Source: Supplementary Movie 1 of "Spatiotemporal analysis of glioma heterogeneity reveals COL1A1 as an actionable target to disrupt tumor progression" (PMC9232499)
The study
The authors examine how cells are arranged and how they move inside high-grade gliomas, using mouse tumour models, human tumour tissue, live slices of tumour and imaging in living mice.

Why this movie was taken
It is one of four movies (1 to 4) of the tumour core. Mouse NPA glioma cells (NRAS-G12V, with shRNA knockdown of p53 and Atrx) expressing GFP were implanted in the brains of C57BL/6 mice. At 19 days the brains were cut into 300 µm slices and kept alive in culture at 37 °C. Green is GFP, marking tumour cells; other cells are not labelled, so dark areas are not necessarily empty. Single panel, time-lapse confocal imaging within the thickness of the slice, one image every 10 min for 293 cycles (about 49 h). No drug treatment is mentioned for this movie. No clock or scale bar is visible in the first and last frames; the scale of this movie is not stated.

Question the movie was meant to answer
How do glioma cells move within the tumour core, and how does their movement compare between different areas of the field?

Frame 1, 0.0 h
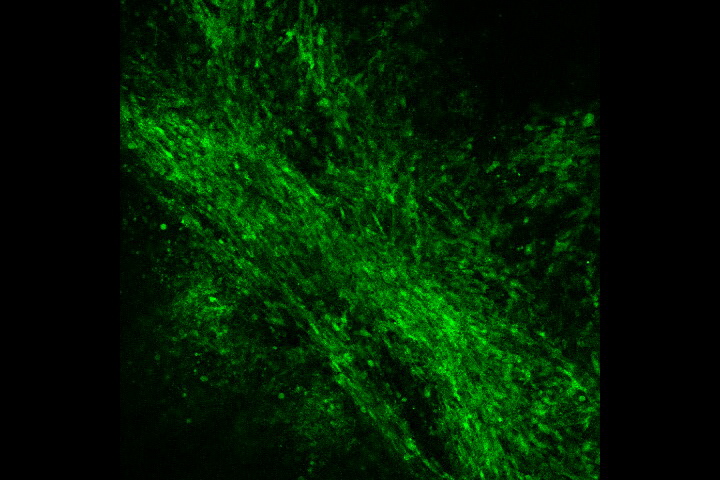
This slice holds living mouse glioma driven by NRAS-G12V with p53 and Atrx knocked down, so growth signalling through RAS is constantly on while a main brake on damaged cells is weakened. GFP reports only the tumour cells; the vessels, microglia and macrophages, glia and matrix that probably lie among them are unlabelled. In other work, glioma cells move by extending a leading process, gripping matrix or neighbours and pulling the body forward with actomyosin. In simulations of crowded glioma cells, elongated cells steer past each other and line up, giving flocks that go one way or streams that pass both ways (PMC7244185). The movie asks whether core cells move together or independently, and whether this differs between regions.

At the start the tumour is already organised unevenly. Spindle-shaped cells lie parallel in a broad, dense band crossing the field, and a narrower strand of aligned cells runs along one flank, separated from it by a GFP-poor gap. On the band's opposite flank, looser bundles of aligned cells join it at an angle of roughly 40 degrees, so the tissue has more than one axis. Elsewhere cells are sparser and less ordered, and some are rounded and isolated; these could be dividing, dying, weakly attached or elongated cells cut end-on by the optical plane. Alignment gives an axis but not a direction: cells in the band could stream one way, pass in both directions or stay put, and only later frames can tell.

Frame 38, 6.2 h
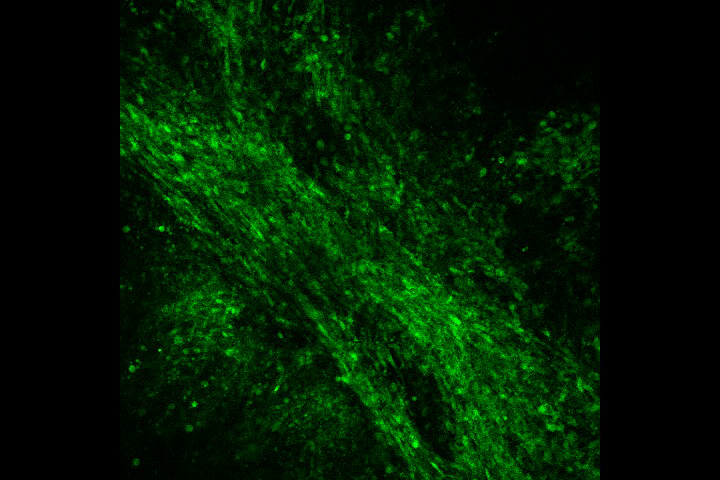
The tumour cells in the band mostly hold their places over these six hours, so the shared axis is kept largely by cells that stay rather than by a visible stream. The whole field, sparse tissue included, shifts together by about half a cell body, which is a movement of the slice or stage rather than migration. Beyond that shift, only about one band cell in ten moves more than a third of a body length along the axis in two hours, some each way. Spindle outlines flicker as cells change shape or depth, yet most of the same bright bodies can still be found hours later. Contact with neighbours, and perhaps unlabelled matrix, probably both aligns and confines them.

The flanking strand becomes broader and more densely filled, while the GFP-poor gap beside it extends along the band and thin, elongated cells line its end. Cells have probably moved out of this zone and into the strand, although tissue shifting through the optical plane could contribute.

Outside the band, more cells now look rounded and separate, especially in the looser areas. Weakened adhesion, mitosis or slice stress could each explain this, and no division is resolved here.

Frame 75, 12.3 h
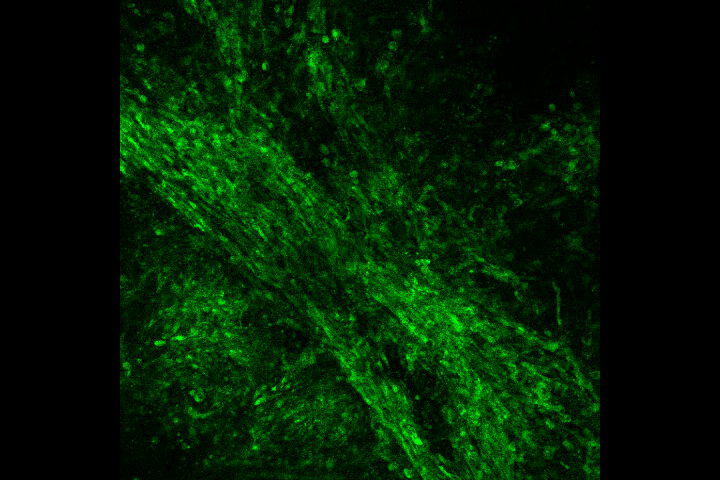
The tumour cells behave differently by region: the band keeps its axis, while the loose tissue beyond the flanking strand is repopulated. There, scattered rounded cells give way over several hours to a denser population of small elongated cells, some lying in curved rows at an angle to the band, and GFP in its emptier part rises by more than half. This weakens slice stress as a general explanation for the earlier rounding. Cells have probably crawled in or risen into the optical plane; division could contribute but is not resolved.

Within the band, spindle cells keep the same degree of alignment at both ends, and most bodies stay where they were. A few per cent travel a third of a body length or more along the axis in two hours, in both directions about equally, so the band is neither sliding as one sheet nor streaming one way. The GFP-poor gap persists as cells rearrange along its edges, perhaps because unlabelled tissue occupies it.

In the sparse tissue beyond the band, a thin cell or process appears late and lengthens within about an hour, steeply angled to the band. Freed from crowding, tumour cells probably choose their own direction more readily.

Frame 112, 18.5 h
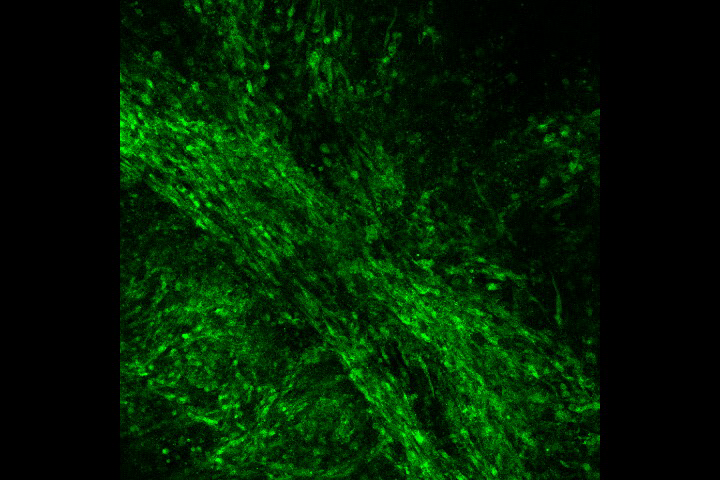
The tumour cells beside the flanking strand are now organising into curved streams, so this region is gaining local order on an axis of its own. Over six hours more elongated cells fill the loose tissue, and their rows bend around a rounded, whorl-like patch next to the strand instead of following the band. Crowded spindle cells probably align with their neighbours and turn together where streams meet, as in other dense cultures of elongated cells. The patch itself shows no measurable rotation. The whole crowded region begins to creep toward the strand, by about a third of a cell body in this interval, while the sparse tissue across the band stays still.

The band keeps its axis and most of its cells keep their places, including much of its bright cluster, where single spindle bodies are now easier to tell apart. A slender process extends into the GFP-poor gap from a cell at its end, roughly along the gap's length, so the space can be entered.

The thin, steeply angled process in the sparse tissue has stayed almost in place since it appeared, which weakens my earlier reading of freer migration there. Nearer the band, a second slender cell becomes visible and lengthens from about 17 h, so probing is not confined to one cell.

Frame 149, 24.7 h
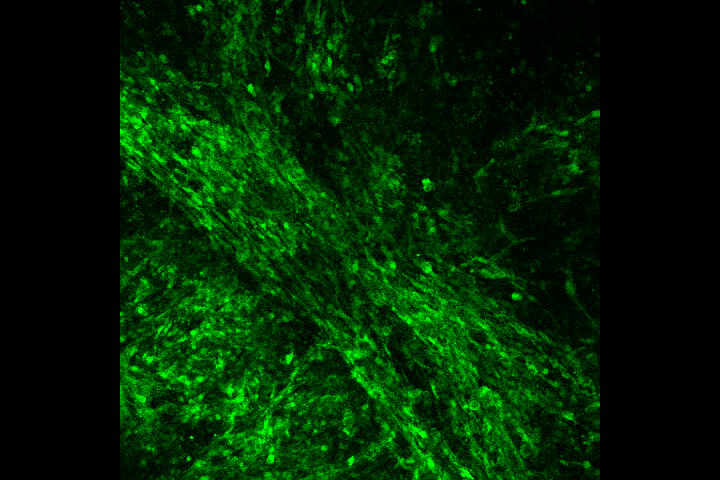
The tumour cells beside the flanking strand now advance together toward the strand and band, while the sparse tissue on the far side stays still. The crowded region moves by about three quarters of a cell body in six hours and the strand by less, so the tissue between them is being pressed together. Many crowded cells point along this direction, which crosses the band's axis, as expected if they are migrating that way; growth pressure or slow settling of the slice could also push them. Between about 20 and 22 h, cells beside the whorl gather into a compact bright cluster, which loosens by 24.7 h. The main band keeps its axis, and its few mobile cells still go both ways.

In the sparse tissue, the steeply angled process proves to belong to a spindle cell. The cell pulls in its process, becomes three-pronged at about 21 to 22 h, sends a long process out at a new angle, and shifts its body by about one and a half body lengths by 24.7 h. This is probing followed by turning and real movement.

Nearer the band, a cell with a forward process at about 19 to 20 h draws in and becomes bright and lobed by about 20.5 h, then stays put for four hours. That is long for a typical mitosis, so blebbing, dying or clumped cells are more likely.

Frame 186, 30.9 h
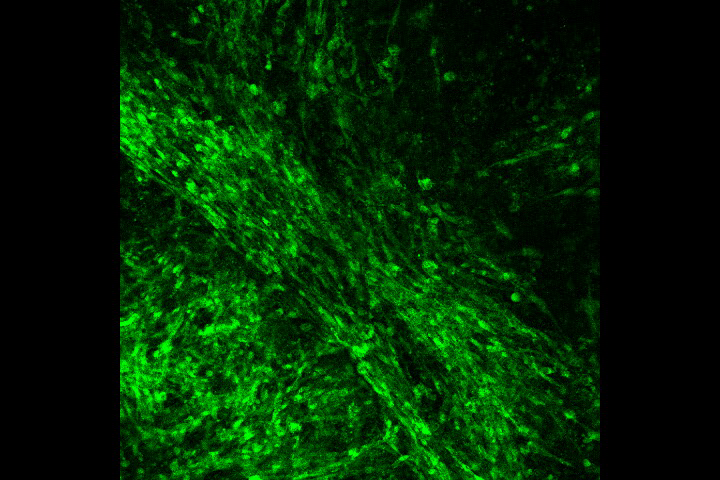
Tumour cells in the crowded region beside the flanking strand rearrange into a mesh while the region as a whole keeps advancing toward the band. It moves by nearly one cell body in this interval, the strand by a little less, the band's near parts by about a third of a body, and the sparse tissue hardly at all. The tissue therefore narrows between a moving side and a fixed side. Small elongated cells shift hourly around rounded GFP-poor holes, one of which can be followed from about 27.7 to 30.9 h; a vessel or unlabelled cells might occupy it. From 28.9 h, cells at the far side of this region gather into a denser stream that crosses the band's axis. In the GFP-poor pocket near the strand, oval cells become visible, having crawled in or risen into the optical plane.

In the sparse tissue, a few spindle cells form a line by about 26.7 h that lasts to 30.9 h, showing that sparse cells can align too, perhaps along an unlabelled fibre or vessel. The steeply angled spindle cell moves nearly two body lengths further by about 26.5 h and then stops, so sparse cells can relocate as well as probe. The lobed cell or clump has now persisted for ten hours, further disfavouring mitosis.

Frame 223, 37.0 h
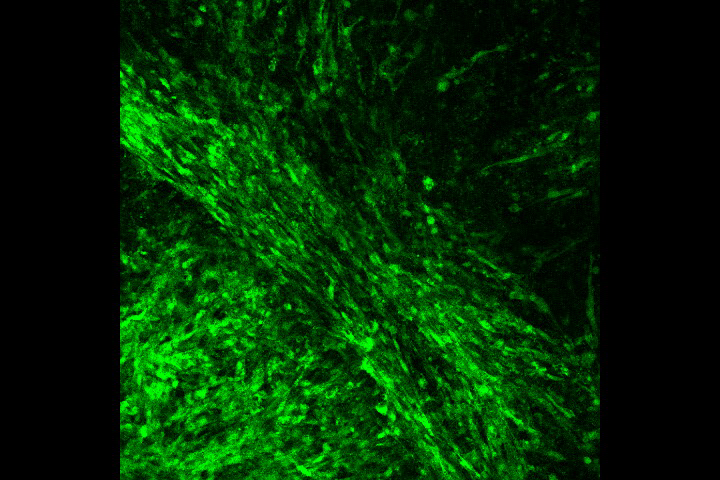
The tumour cells are closing the long-lasting gap between strand and main band chiefly because the strand itself is carried toward the band. The strand shifts sideways by about three quarters of a cell body in six hours, driven or accompanied by the crowded cells behind it, which advance by nearly a whole body. Thin spindle cells also appear in the gap, parallel to both flanks, and GFP there rises. Crawling along the gap, movement in depth or division could add them.

In the crowded region the mesh becomes more continuous, and its larger holes shrink or change shape from hour to hour, which weakens my vessel interpretation and fits temporary spaces or mobile unlabelled cells better. Small elongated cells also fill much of the GFP-poor pocket near the strand by 37.0 h. The main band keeps its axis, with a few cells moving each way along it and no net stream.

In the sparse tissue, one bright, rounded cell becomes pinched by about 31 h and is replaced by two similar bodies by about 33.5 h, which stay side by side. This is probably a division, although a second cell entering the plane cannot be excluded. Elsewhere, a slender cell or process lengthens between about 34 and 37 h toward a rounded body, and they now look continuous: one cell with a long process, or two touching cells. The nearby line of spindle cells persists, so order in sparse tissue can also be stable.

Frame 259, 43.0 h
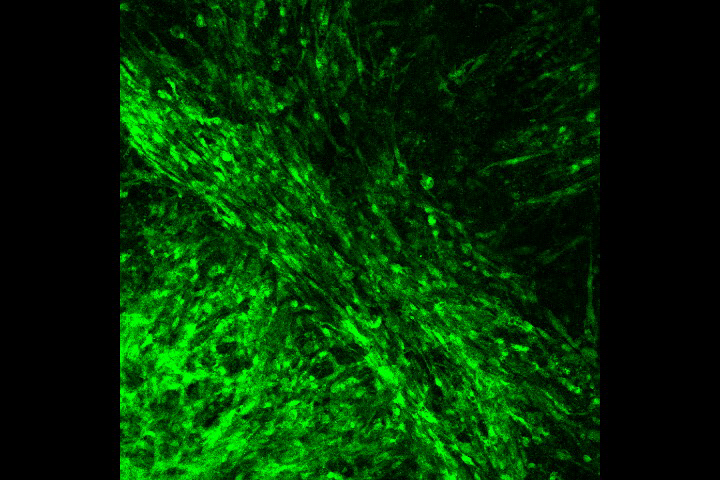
The tumour cells beside the flanking strand reopen spaces as well as closing them, so my 37.0 h reading of closure of the mesh describes only a passing phase; their advance toward the band nevertheless continues at nearly the same pace. Short files of elongated cells line up across the band's axis around 40 to 41 h, then rearrange into a coarser mesh with enlarged GFP-poor holes. Part of the pocket near the strand also clears again. Cells are probably regrouping into cords around mobile unlabelled cells or soft matrix, although depth shifts could contribute.

The main band keeps its axis and most of its cells. The strand's bright node loosens into elongated segments along the strand by 43.0 h, while the strand is still being carried sideways.

Far across the band, a region that was almost free of GFP begins to fill from about 40 h with thin, parallel spindle cells pointing across the band's axis. They could be invading or rising into the optical plane; either way, an aligned group can arise without crowding.

In the sparse tissue, the slender process joined to a rounded body is replaced by a compact, lobed shape by 38 h, and branched, elongated forms return by 42 to 43 h. Retraction and renewed probing fit best; division is possible but unresolved. A neighbouring spindle cell stays nearly fixed.

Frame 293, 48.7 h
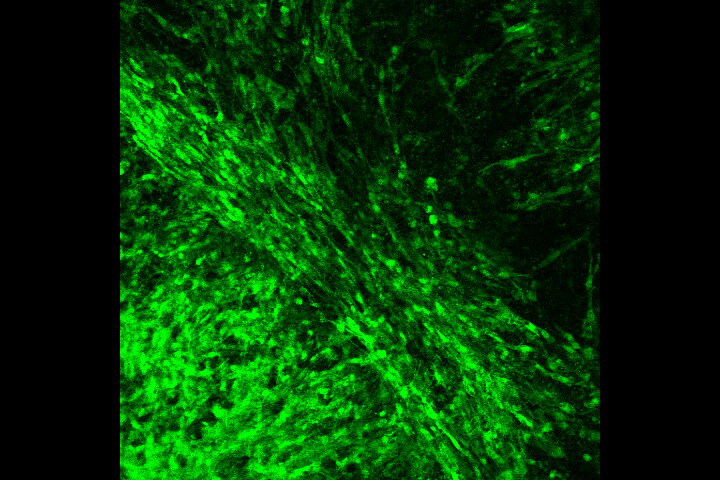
The tumour cells in the crowded region beside the flanking strand are regrouping again: the coarse mesh with large GFP-poor holes breaks up from about 45 h into a finer, denser weave of short cells by 48.7 h. The region still advances toward the band but more slowly, perhaps because the tissue ahead of it is now packed. One hole can be followed almost to the end, moving by about one cell body before it breaks up, so it is carried with the tissue rather than anchored. Crawling, depth shifts and division could all contribute.

The main band keeps its axis, as it has for the whole movie; most of its cells hold their places and a few move each way.

Far across the band, the once-empty region becomes a dense brush of parallel spindle cells, now several times richer in GFP than a day earlier. Invasion or movement in depth could supply them.

In the sparse tissue, the nearly fixed spindle cell loses both long processes within about 20 minutes at 45 to 45.3 h, stays compact until about 47.5 h, becomes two-lobed, and is elongated again at the same site by 48.7 h, its processes following their former paths. Retraction and regrowth or mitotic rounding could explain this; no separate daughters are resolved. The band, the advancing crowd and the sparse tissue thus end with different behaviour, without one shared movement across the core.

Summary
NRAS-driven glioma cells in this core slice showed three behaviours side by side. In the main band, spindle cells stayed parallel from 0 to 48.7 h; most held their places for hours and only a few per cent moved a third of a body length in two hours, about equally each way, so the axis is kept largely by resident cells, probably through contact or unlabelled matrix. Beyond the flanking strand, loose tissue refilled by 12.3 h, formed curved streams by 18.5 h, and from then advanced as a whole toward the strand and band, by nearly one cell body every six hours until it slowed after 43 h. The strand was carried the same way, about three cell bodies sideways between 6 and 48.7 h, and the gap beside the band narrowed. The crowded region became about five times richer in GFP, while the band rose by about a quarter. Inflow, division, movement in depth or brighter GFP could contribute. Across the band, sparse tissue stayed still while separate cells probed, turned and occasionally relocated or probably divided, and from about 40 h a once-dark area filled with parallel spindle cells.

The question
The movie largely answers this. Cells did not share one movement across the core: the band was nearly stationary with a little two-way shuttling along its axis, the crowded region moved collectively one way across that axis (about 18 to 49 h), and the sparse tissue hardly moved. Speed fell smoothly from the crowded side to zero beyond the band. A half-body shift of the whole field in the first six hours is slice or stage drift. The movie does not show whether the crowded cells crawl or are pushed by growth, or whether the slice slowly settles. Cells lost from view early are undercounted, so fast cells may be missed, and one optical plane leaves movement in depth open.

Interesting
First, the crowded cells press toward the strand with many of their long axes along the direction of travel, yet the band's alignment survives. Active migration would explain the orientation; growth pressure or slice settling would explain the graded squeeze. The advance is clear; its cause is a guess. Blocking myosin or proliferation separately, with three-dimensional imaging, would test this.

Second, a process-bearing cell near the band's sparse side becomes lobed at about 20.5 h and stays almost fixed to 48.7 h. Its persistence argues strongly against mitosis; dying cells, a blebbing cell, an adhesive cluster or macrophages holding engulfed GFP are possible. A live caspase reporter plus staining for macrophages would separate these.

Third, long processes in sparse tissue lengthen, swing and retract, usually around a fixed body, but one cell turned and then moved more than three body lengths between about 19 and 26.5 h. Probing may choose a path before travel, or connect cells, as tumour microtubes do in other gliomas. Probing and occasional travel are secure, connection weak. Membrane labelling in three dimensions, dye transfer and gap-junction blockade would test it.

